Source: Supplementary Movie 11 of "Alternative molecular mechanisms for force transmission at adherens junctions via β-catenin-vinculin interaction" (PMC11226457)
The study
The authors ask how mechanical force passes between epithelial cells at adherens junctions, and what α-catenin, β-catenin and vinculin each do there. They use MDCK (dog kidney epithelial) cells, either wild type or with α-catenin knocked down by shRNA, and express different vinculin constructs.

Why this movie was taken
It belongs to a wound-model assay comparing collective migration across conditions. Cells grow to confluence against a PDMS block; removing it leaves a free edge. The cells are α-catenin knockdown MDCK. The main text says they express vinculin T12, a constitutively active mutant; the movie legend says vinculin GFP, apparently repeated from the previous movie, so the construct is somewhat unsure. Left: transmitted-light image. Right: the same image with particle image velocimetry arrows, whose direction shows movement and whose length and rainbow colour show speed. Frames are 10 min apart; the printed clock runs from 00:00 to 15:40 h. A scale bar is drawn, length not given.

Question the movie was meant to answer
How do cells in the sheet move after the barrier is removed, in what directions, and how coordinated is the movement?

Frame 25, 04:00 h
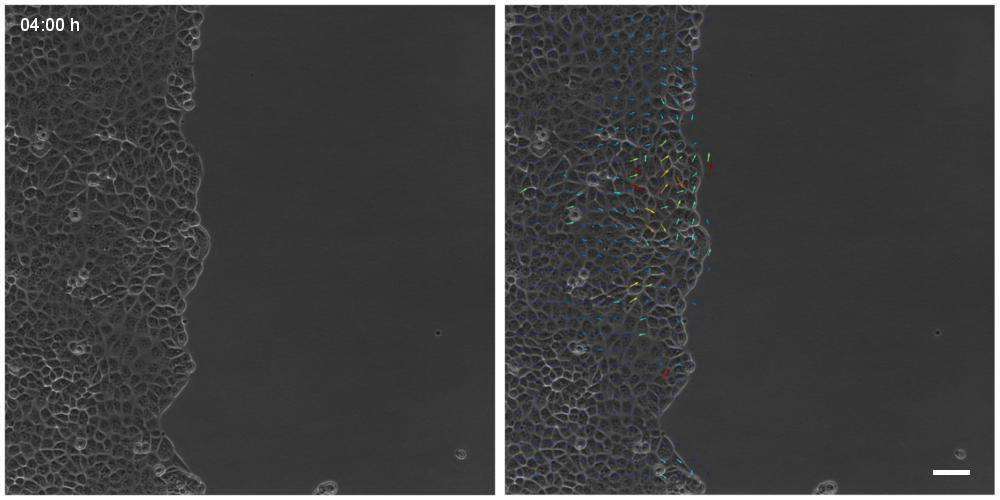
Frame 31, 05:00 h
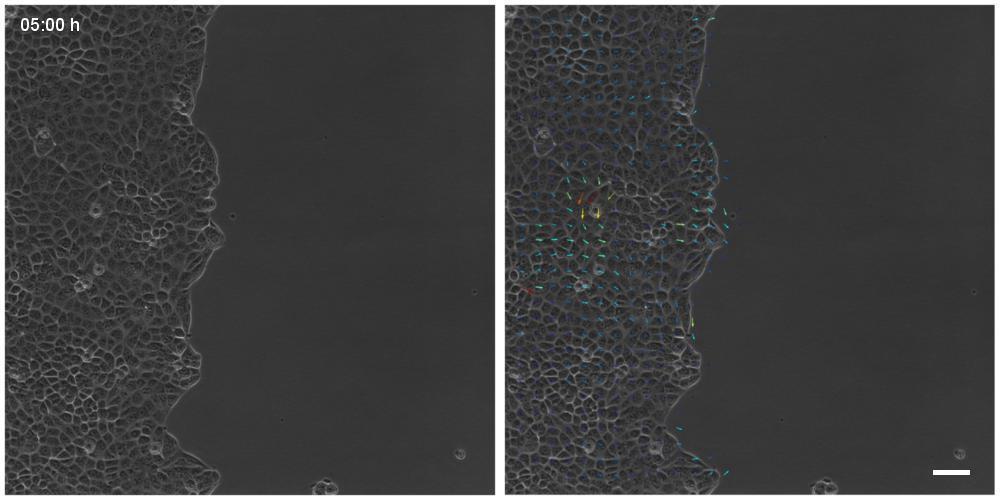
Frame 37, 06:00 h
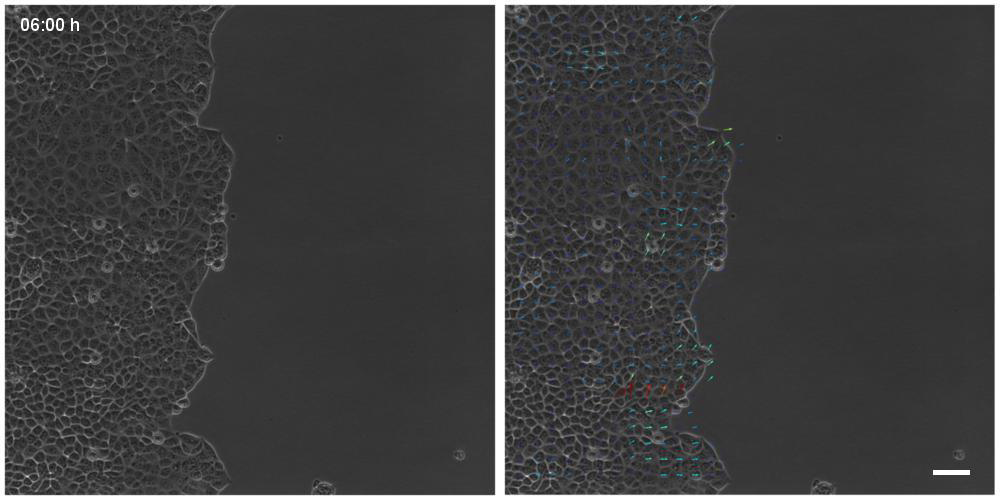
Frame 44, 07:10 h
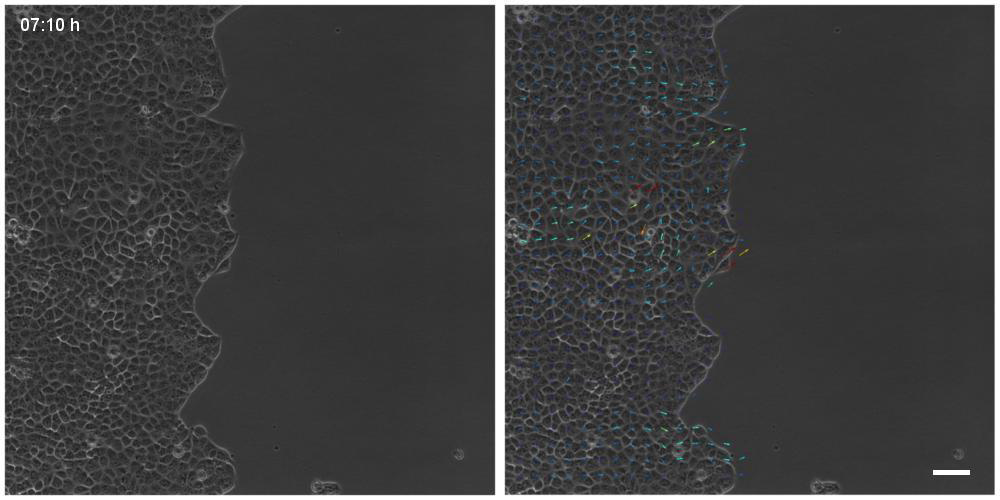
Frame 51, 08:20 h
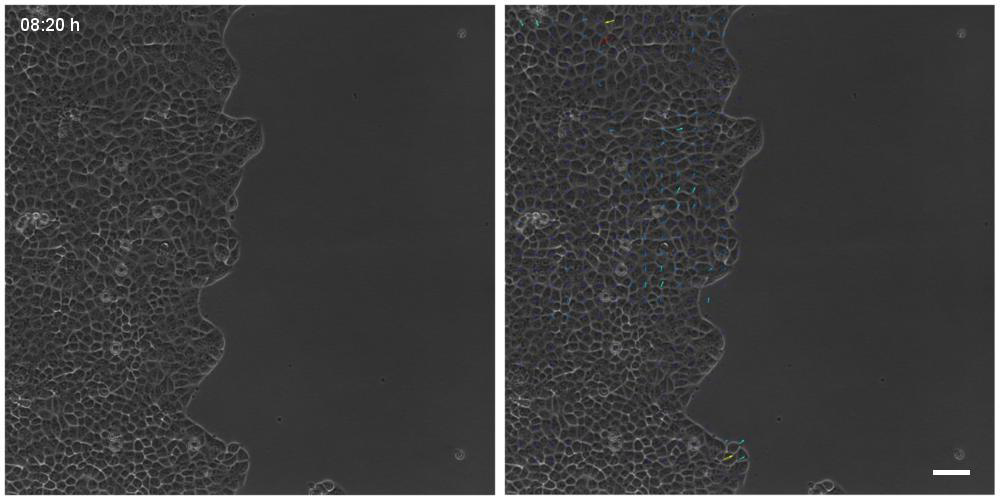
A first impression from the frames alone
Leadership is lost where border cells round up and kept where the tip cell never rounds. Frames: the pointed fronts of the middle bulge collapse as border cells become round and phase-bright, around 03:30 and 05:20–06:00. The flat cell at the finger tip is never seen to round from about 08:50 to the end and keeps its place. Established: mitotic cells normally reduce spread substrate contact. Inference: division timing may decide which border cell can stay a leader, or leader cells may delay division. Mitosis is not confirmed by a marker.

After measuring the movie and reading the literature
Rounding near bulge points, but leadership usually recovers
In one migrating kidney-cell sheet, four of six pointed fronts that went blunt had a cell rounding up close by, but never clearly beforehand, while the one long finger was led for nearly ten hours by a single flat cell that was not seen to round or divide, a kind of leader already described.

First, what cannot be tested: there is no nuclear or cell-cycle marker and no mitotic block, so whether rounding is mitosis, and whether it causes a leader to fail, is inference throughout.

The reader claimed that points of the middle bulge collapse as border cells round, and that the cell at the finger tip never rounds and stays in front. I scored, by eye and not blind, six times when a pointed front went blunt in the middle and lower bulges. Four of six had a phase-bright round cell close by within 20 min; two of six did not. In none was rounding clearly first: it came one frame later in three and in the same frame in one. One frame is only 10 min, so early mitotic retraction could produce this order. In two further cases the front kept or gained a point beside a round cell. So rounding and blunting go together more often than not here, but blunting also happens without it.

Nor is the lead lost for good. In the two measured episodes the bulge stalls locally, does not retreat appreciably, and is pointed again in roughly 1-1.5 h. In Movie 10 the foremost cell of a thin chain rounds, divides, and its daughters are still foremost; that is one case.

The finger leader is one large flat cell followed for 9.8 h without rounding, while neighbours round beside it. It may have two nuclei, which is unproven. One similar flat leader was seen in each of Movies 9 and 10, for about 7 and 3 h, so the trait is not evidently special to T12. With an assumed 20-h cycle, ten hours without division is not rare for one cell.

Measurements against my reading: edge brightness is followed by weak slowing in this movie (r about -0.11, just outside the shuffle range, seven lags uncorrected), and bright sites advance less over two hours in two of three movies; Movie 10 goes the other way, and the correlation is null in both siblings.

The source paper reports only PIV direction and speed for this assay (Fig. 4i-j, Supplementary Table 7). The nearest known work I opened, PMC9091983, already states that p21-dependent cell-cycle delay instructs flattened leader cells. What is left as new is only the brief pause and recovery around rounding, from a handful of events in one movie. Verdict: a real, ordinary pattern; the claim that leadership is lost by rounding is too strong.

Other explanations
R1 (~25%): mitotic entry of a border cell does blunt the point, retraction being its first sign. For: 4 of 6 episodes, local stalls, weak slowing. Against: 2 of 6 without rounding, 2 opposite cases, quick recovery, Movie 10 division at the front. Even if true, it interrupts rather than ends leadership. R2 (~10%): the finger leader's not rounding is chance. With an assumed cycle of about 20 h (general knowledge, not measured) odds are roughly even for one cell. Against: similar cells in Movies 9 and 10, but only one each and followed for less time. R3 (~5%): imaging artefact. Against: stable debris, local changes, apparent one-to-two divisions.

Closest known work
PMC9091983 (opened), commentary by authors of Kozyrska et al., Science 2022: leader cells are flattened, have raised p53/p21, and p21-dependent CDK inhibition and cell-cycle delay instruct leader fate; also cites non-proliferative or cytokinesis-impaired leaders elsewhere. Same: flat leader that does not divide, and the link between cell-cycle delay and leading. Differs: no timing of rounding against loss of a point. Left as new: only the unproven timing of pause and recovery here. The Science paper was not openable. PMC6110746 (opened by terms): followers' mechanics elect leaders; no division passage returned. PMC6703715, PMC7860123 (abstracts only): wound-induced polyploidy in fly.

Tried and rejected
Automatic tip crop locked on to the panel border; discarded. The front mask smooths points and cuts overhangs, and the fall-off measure worked for episode 2 but not clearly for episode 1. My first statement that a division cost nothing front-wide was too strong: a check shows weak slowing here and lower 2-h advance in 2 of 3 movies. Not run: blind scoring, a chance rate for 4 of 6, a mitosis rate per edge cell. Cannot be run: marker-based mitosis, nuclear count, mitotic block.

